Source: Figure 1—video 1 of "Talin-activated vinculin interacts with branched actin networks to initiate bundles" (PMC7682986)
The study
The authors use purified proteins, with no cells, to test how full-length human vinculin, activated by a talin fragment (VBS1), interacts with actin networks of different organization.

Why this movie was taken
It compares lamellipodium-like branched actin networks made without and with activated vinculin. Glass is printed with bar patterns (3 × 15 µm) coated with WASP pWA, which activates the Arp2/3 complex so that branched actin is nucleated there; white arrows mark the pattern. The mix holds 4 µM actin, 8 µM profilin, 120 nM Arp2/3 complex and 16 nM capping protein, in a chamber 10 µm high. Top: no vinculin, actin channel only. Bottom: with 250 nM VBS1-activated vinculin, actin channel on the left and vinculin channel on the right. Grey is Alexa-568 actin; green is Alexa-488 vinculin. Wide-field epifluorescence. The printed clock runs from 0 to 84 min. Scale bar 15 µm.

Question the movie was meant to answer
How does the actin network on the pattern develop over time with and without activated vinculin, and where is the vinculin signal relative to the actin?

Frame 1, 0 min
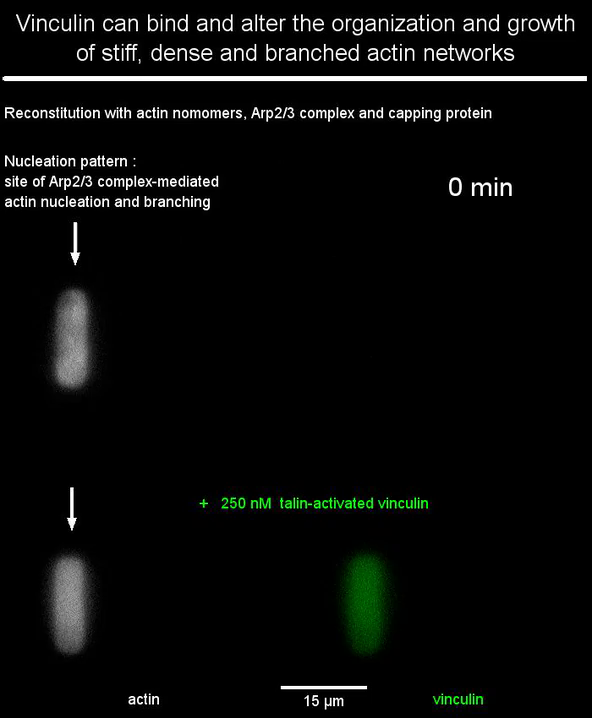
Printed WASP pWA stands in for the front of a lamellipodium: it activates the Arp2/3 complex, which, in this well-studied kind of assay, branches new filaments off existing ones right at the coated surface. Profilin holds the actin monomers in reserve, suppressing spontaneous nucleation while still feeding barbed ends, and capping protein stops those ends soon after they form. This keeps the filaments short and the network dense, with new subunits added at the pattern pushing older network away. Vinculin normally hides its actin-binding tail against its head; the talin VBS1 fragment loosens that hold. In other work, the freed tail binds filament sides and can bundle them, so the experiment asks whether it can also engage this dense meshwork and change how it grows.

At clock 0, Arp2/3-driven assembly has evidently already begun, since both bars carry actin confined to the pattern, with no filaments or bundles resolved beyond it. The two networks look alike in extent, the vinculin-free one slightly patchier. Vinculin already gives a dim, fairly even signal over the bar matching its actin, probably from binding the young network, though adsorption to the coated glass could contribute. Wide-field imaging sums through the depth, so network height cannot be read here.

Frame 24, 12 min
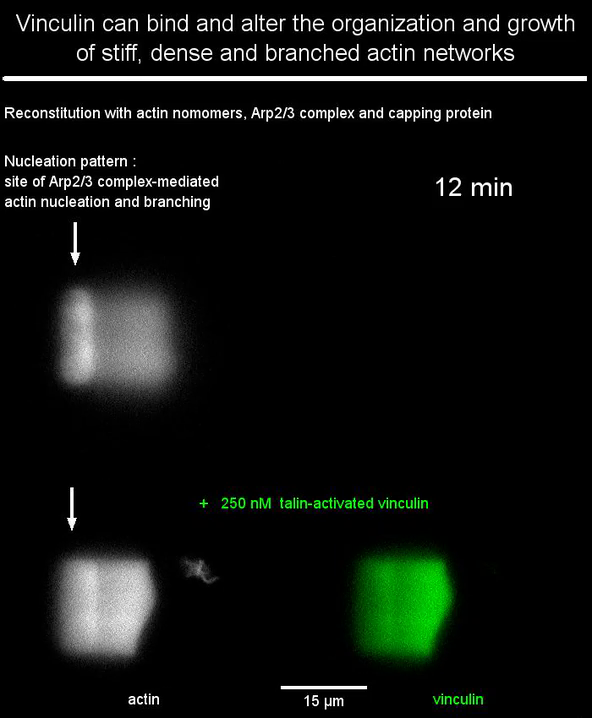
Arp2/3-driven assembly at the WASP stripe is now pushing older network off to one side, so each bar has become a sheet still rooted in its pattern. For the first 3 min the signal mainly brightens and gains a halo, probably as the network grows upward out of focus; by 6 min it spreads sideways, as if bending over. The vinculin-free network first appears as a diffuse haze and gains a clearer outline only by 12 min, when the sheet measures about 18 µm from its rooted side. With vinculin, it is compact, brighter and sharp-edged from 6 min and shorter, about 15 µm. I count from the rooted side because both bars shift about 2 µm between 3 and 6 min, perhaps a reset of the field.

Vinculin has left the pattern with the actin and is strongest in the older, far part, so glass adsorption cannot explain most of its signal. It probably binds filament sides and accumulates with network age, possibly crosslinking the meshwork. Greater actin density would fit, but thickness and focus also affect wide-field brightness.

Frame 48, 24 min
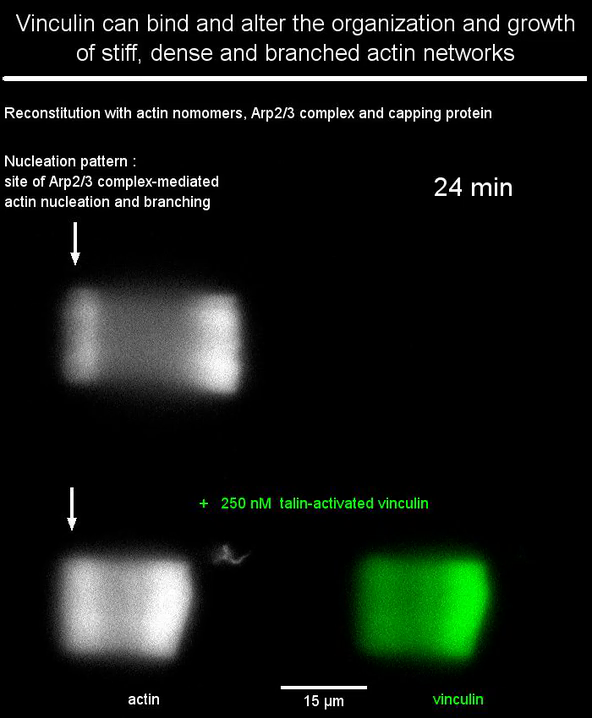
Both WASP stripes keep feeding new branched actin in at the pattern, so each sheet lengthens by carrying its oldest edge outward, but the vinculin-bound sheet advances only about 0.6 times as fast. Its far edge gains about 7 µm against nearly 12 without vinculin, and both quicken after 18 min, to about 0.65 and 1.1 µm/min. Yet the total actin signal rises by about the same amount in both sheets, if the two panels share a display range, as their equal start suggests. Activated vinculin therefore probably packs similar amounts of actin into a shorter, denser sheet. This fits crosslinks resisting expansion better than barbed-end capping, which is known for vinculin tail (PMC11532549), though this is one network of each kind.

The vinculin-free far end turns sharp and bright by 15 min and then moves outward as a unit, probably having come down into focus. The earlier contrast in edge brightness and sharpness was therefore not specific to vinculin. Its middle stays dim, whereas the vinculin-bound sheet is more even.

Vinculin remains weak at the pattern, where actin is bright, and strong at the old end, so vinculin per actin appears to rise with network age.

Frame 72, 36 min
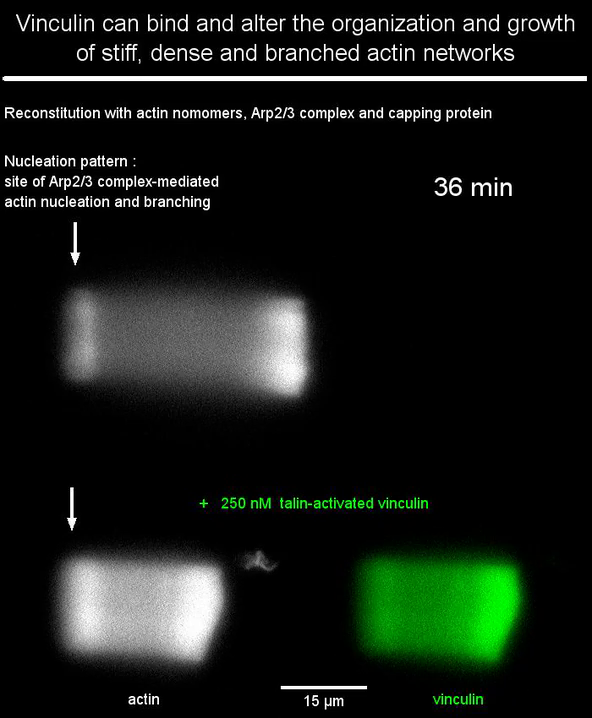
Assembly continues at both WASP stripes, and both sheets move outward as coherent gels, their old ends keeping their shape while new network is inserted behind. The vinculin-free edge gains nearly 12 µm and the vinculin-bound edge about 5.5 µm. Both are starting to slow, the vinculin-bound one more: from about 0.55 to 0.4 µm/min, against about 1.05 to 0.95. The gap has now lasted 24 min, which argues for a sustained effect on packing or transport rather than a late start, though still in one network of each kind.

The bright old ends do not widen; the middle behind them lengthens, dimmer without vinculin. Network leaving the stripe gains some vinculin relative to actin over its first 10 to 15 min, so binding seems to lag assembly. That gain then levels off well below the vinculin-rich old end, which travels as a block. Age alone therefore does not explain the pattern: the first-built end may be denser or thicker, or have bound vinculin when more was free.

A small actin fragment ahead of the vinculin-bound sheet advances in step, staying about 4 µm ahead, perhaps through a faint tether.

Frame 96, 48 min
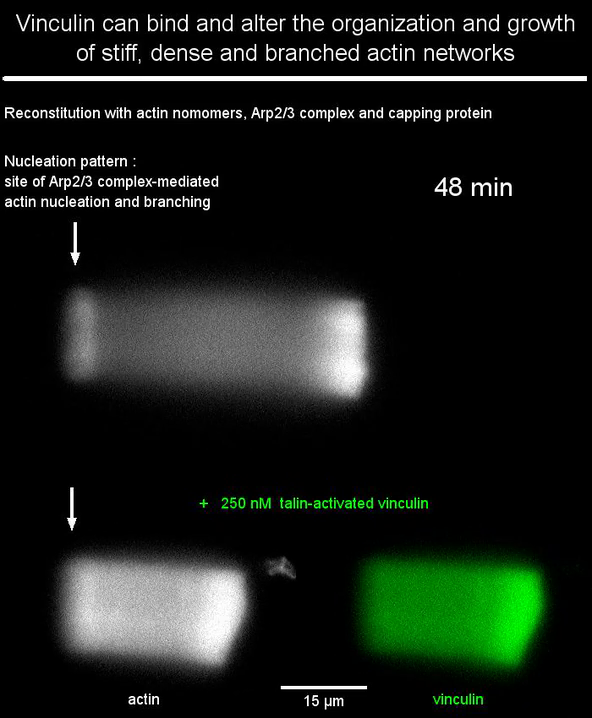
Assembly continues at both WASP stripes, but the vinculin-bound network is slowing further. Its old edge advances about 4 µm, against 5.5 µm before, with the later half slower than the first. The vinculin-free edge moves about 10.5 µm, only slightly less than before, so the rate gap has widened to roughly 2.5-fold.

Actin at both patterns is dimmer by over 10%, and in the vinculin-bound sheet the stripe now blends into the middle, so less filament is probably held at the nucleation zone. Bleaching contributes little, since the oldest, longest-lit ends keep their brightness. In the same kind of assay, denser networks grow more slowly because they exhaust monomers locally, while use of Arp2/3 complex was estimated as too small to matter and wall friction appeared minor (PMC5608943). Monomer shortage in a denser vinculin-bound gel is therefore a strong candidate, beside crosslinks resisting outward motion.

Vinculin stays concentrated in the travelling old end, and the middle still does not catch up, again arguing against simple accumulation with age. The loose fragment keeps pace without changing shape, consistent with a tether or with fluid pushed ahead.

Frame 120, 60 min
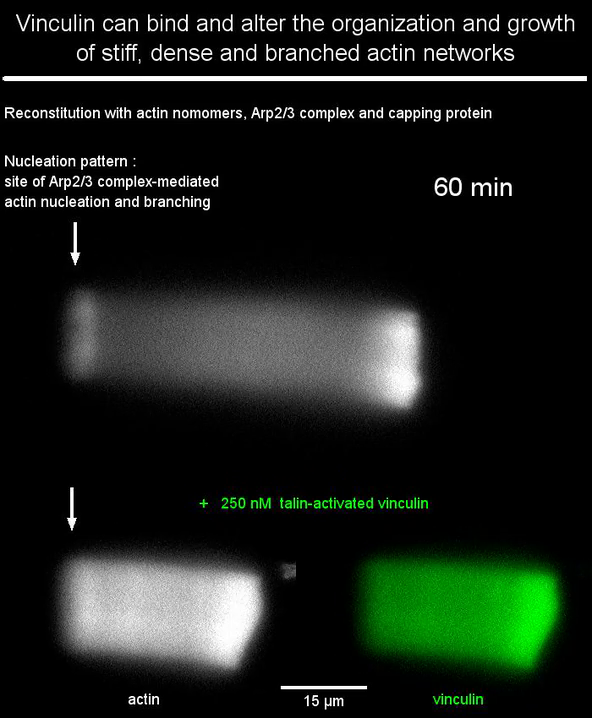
The vinculin-bound network is stalling further, while the vinculin-free one now slows only mildly. Its old edge gains just under 3 µm in 12 min, down from 4, against about 9 µm without vinculin, down from 10.5, so the gap now exceeds threefold. The vinculin-free sheet is much longer yet slows less, so drag from length alone is a poor explanation unless vinculin makes each micron harder to move. Local monomer depletion by a denser network still fits.

Without vinculin, actin just beyond the pattern is about 40% dimmer than farther out. Two processes seem to contribute. Network leaving the stripe now is about a quarter dimmer than network that left at 36 min, so new network is built sparser. But that earlier piece, followed outward with the edge, has itself brightened by about a quarter, as if older network still gains filaments, compacts or thickens. The old end also drifts almost 2 µm sideways, probably because growth or drag is uneven along the bar.

Vinculin still travels with the brightest actin at the old end. The loose fragment slows in step with its sheet, which favors mechanical or fluid coupling over free drift; it now seems to shrink only because the panel edge cuts it.

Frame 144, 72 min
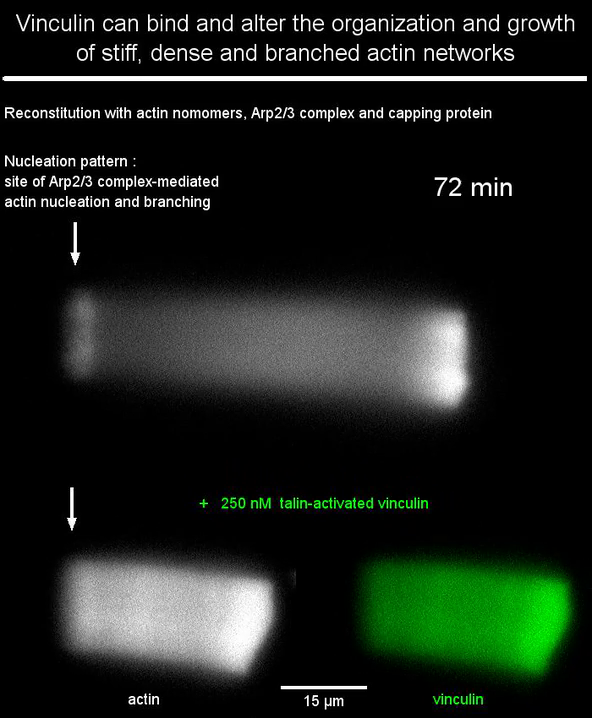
The vinculin-bound network is still losing speed, while the vinculin-free one slows only slightly. Its old edge gains about 2 µm in 12 min, down from just under 3, against a little over 8 µm without vinculin, so the gap is now roughly fourfold, though still in one network of each kind.

Both stripes now deliver thinner network, but to very different degrees. Without vinculin, actin just beyond the pattern has fallen to about half the brightness of the middle, and this dim zone lengthens; sparse network needs fewer monomers per micron, which would help it keep its speed. With vinculin, actin near the pattern is only about 12 to 15% dimmer than the middle, so the sheet slows greatly while thinning little. A shortage of new branches alone would be expected to thin it more, so local monomer shortage or crosslinks resisting outward motion fits better, though neither is shown here.

Sideways drift of the vinculin-free end has paused, while the vinculin-bound end shifts about 1 µm sideways. Vinculin remains strongest in that old end, alongside the brightest actin, and behind it keeps a lower, steady proportion to actin.

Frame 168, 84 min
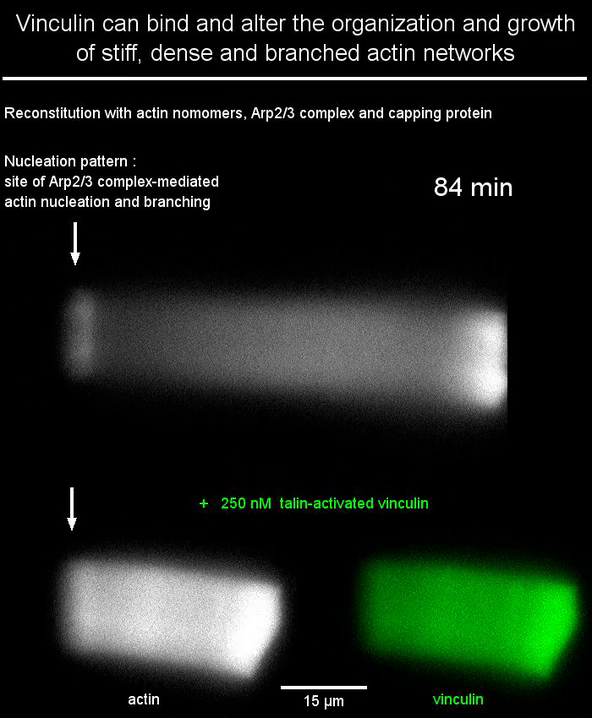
Extension of the vinculin-bound sheet has nearly stalled, while the vinculin-free stripe is still lengthening its own. With vinculin, the old edge gains only 1 to 1.5 µm in 12 min, down from about 2. Without it, the edge moves about 5.5 µm in the first 9 min, roughly 0.6 µm/min, before the panel cuts it off, so the rate gap is now about fivefold. Measured from the rooted side, the sheet ends near 36 µm with vinculin and at least 76 µm without.

Nearly stalled extension does not mean little actin was assembled. The two sheets hold about the same total actin signal, as they have at each stage, so vinculin's sheet carries roughly twice as much per micron, if display ranges match. The vinculin-free sparse zone lengthens further, while network that left the pattern earlier goes on brightening; the vinculin-bound sheet is only about 15% dimmer near its pattern. Its middle brightens about 10%, but mostly as a step in both channels, so illumination or scaling may contribute. Crosslinks resisting expansion, or monomer shortage in a denser gel, still fit.

Vinculin overlaps the whole sheet and remains strongest in its dense, first-built end. It clearly associates with branched actin, but one network of each kind cannot show how it slows extension.

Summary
The WASP pWA stripe activates the Arp2/3 complex, so branched actin is assembled at the pattern while capping protein keeps filaments short. New network pushes older network outward, so distance from the stripe roughly records age. Both bars carry similar actin at 0 min; by 12 min each has become a sheet rooted in its stripe, about 18 µm long without vinculin and 15 µm with it. From 12 to 36 min the vinculin-free edge advances at nearly 1 µm/min, the vinculin-bound edge at about 0.5. The vinculin-bound sheet then slows progressively, to about 0.1 µm/min by 72–84 min, ending near 36 µm. The vinculin-free sheet still moves at about 0.6 µm/min when cropped at about 76 µm. Total actin signal stays similar in the two sheets, so vinculin seems to go with denser packing rather than much less assembly. Activated vinculin, probably bound to filament sides through its tail, travels with the actin and is strongest in the first-built end. Crosslinking or local monomer depletion by a denser gel could explain the slow extension; barbed-end capping fits less well.

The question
Without vinculin, the network becomes a long sheet with a dim middle; with activated vinculin, it becomes a shorter, more evenly bright sheet that nearly stalls. The frames at 24, 48, 60 and 84 min show the lengths diverging. Vinculin overlaps the entire actin sheet and leaves the pattern with it, strongest at the far end and weak at the stripe, even where actin there is bright (24 min). The movie answers clearly where vinculin lies and how these two networks differ. It answers only partly whether vinculin causes the difference: there is one network per condition, no stated VBS1-only control, no certainty that the panels share a display range, and no direct measure of thickness or mechanics.

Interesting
1. Vinculin lags behind actin at the stripe (24 min). Network leaving it gains vinculin relative to actin for 10 to 15 min, then levels off, and later-built network levels off lower, so the middle never catches up with the first-built end. On sparse branched filaments (the paper's Figure 3—video 2) vinculin already lines new branches within minutes, so slow entry into a dense gel or falling free vinculin may matter more than slow binding. The pattern is clear, the cause uncertain. Photobleaching recovery, late addition of labelled vinculin and confocal ratio imaging would test this.

2. The vinculin-bound sheet slows greatly while thinning only about 15% toward its pattern, whereas the vinculin-free sheet keeps extending as its newest network falls to less than half the brightness of its middle. In the same kind of assay without vinculin, denser networks grew more slowly through local monomer depletion (PMC5608943). In both sheets, network also brightens after leaving the stripe, up to about a third without vinculin, so late filling or compaction may occur. I am moderately sure of the contrast; focus and display saturation complicate it. Adding monomers late, or using a bundling-deficient tail mutant, could separate supply from crosslinking.

3. The slanted far edge of the vinculin-bound sheet persists from 9 to 84 min, suggesting a solid gel with little internal flow. The vinculin-free end is also coherent, so a vinculin-specific effect is doubtful. Bleached stripes or microneedle indentation could measure deformation.

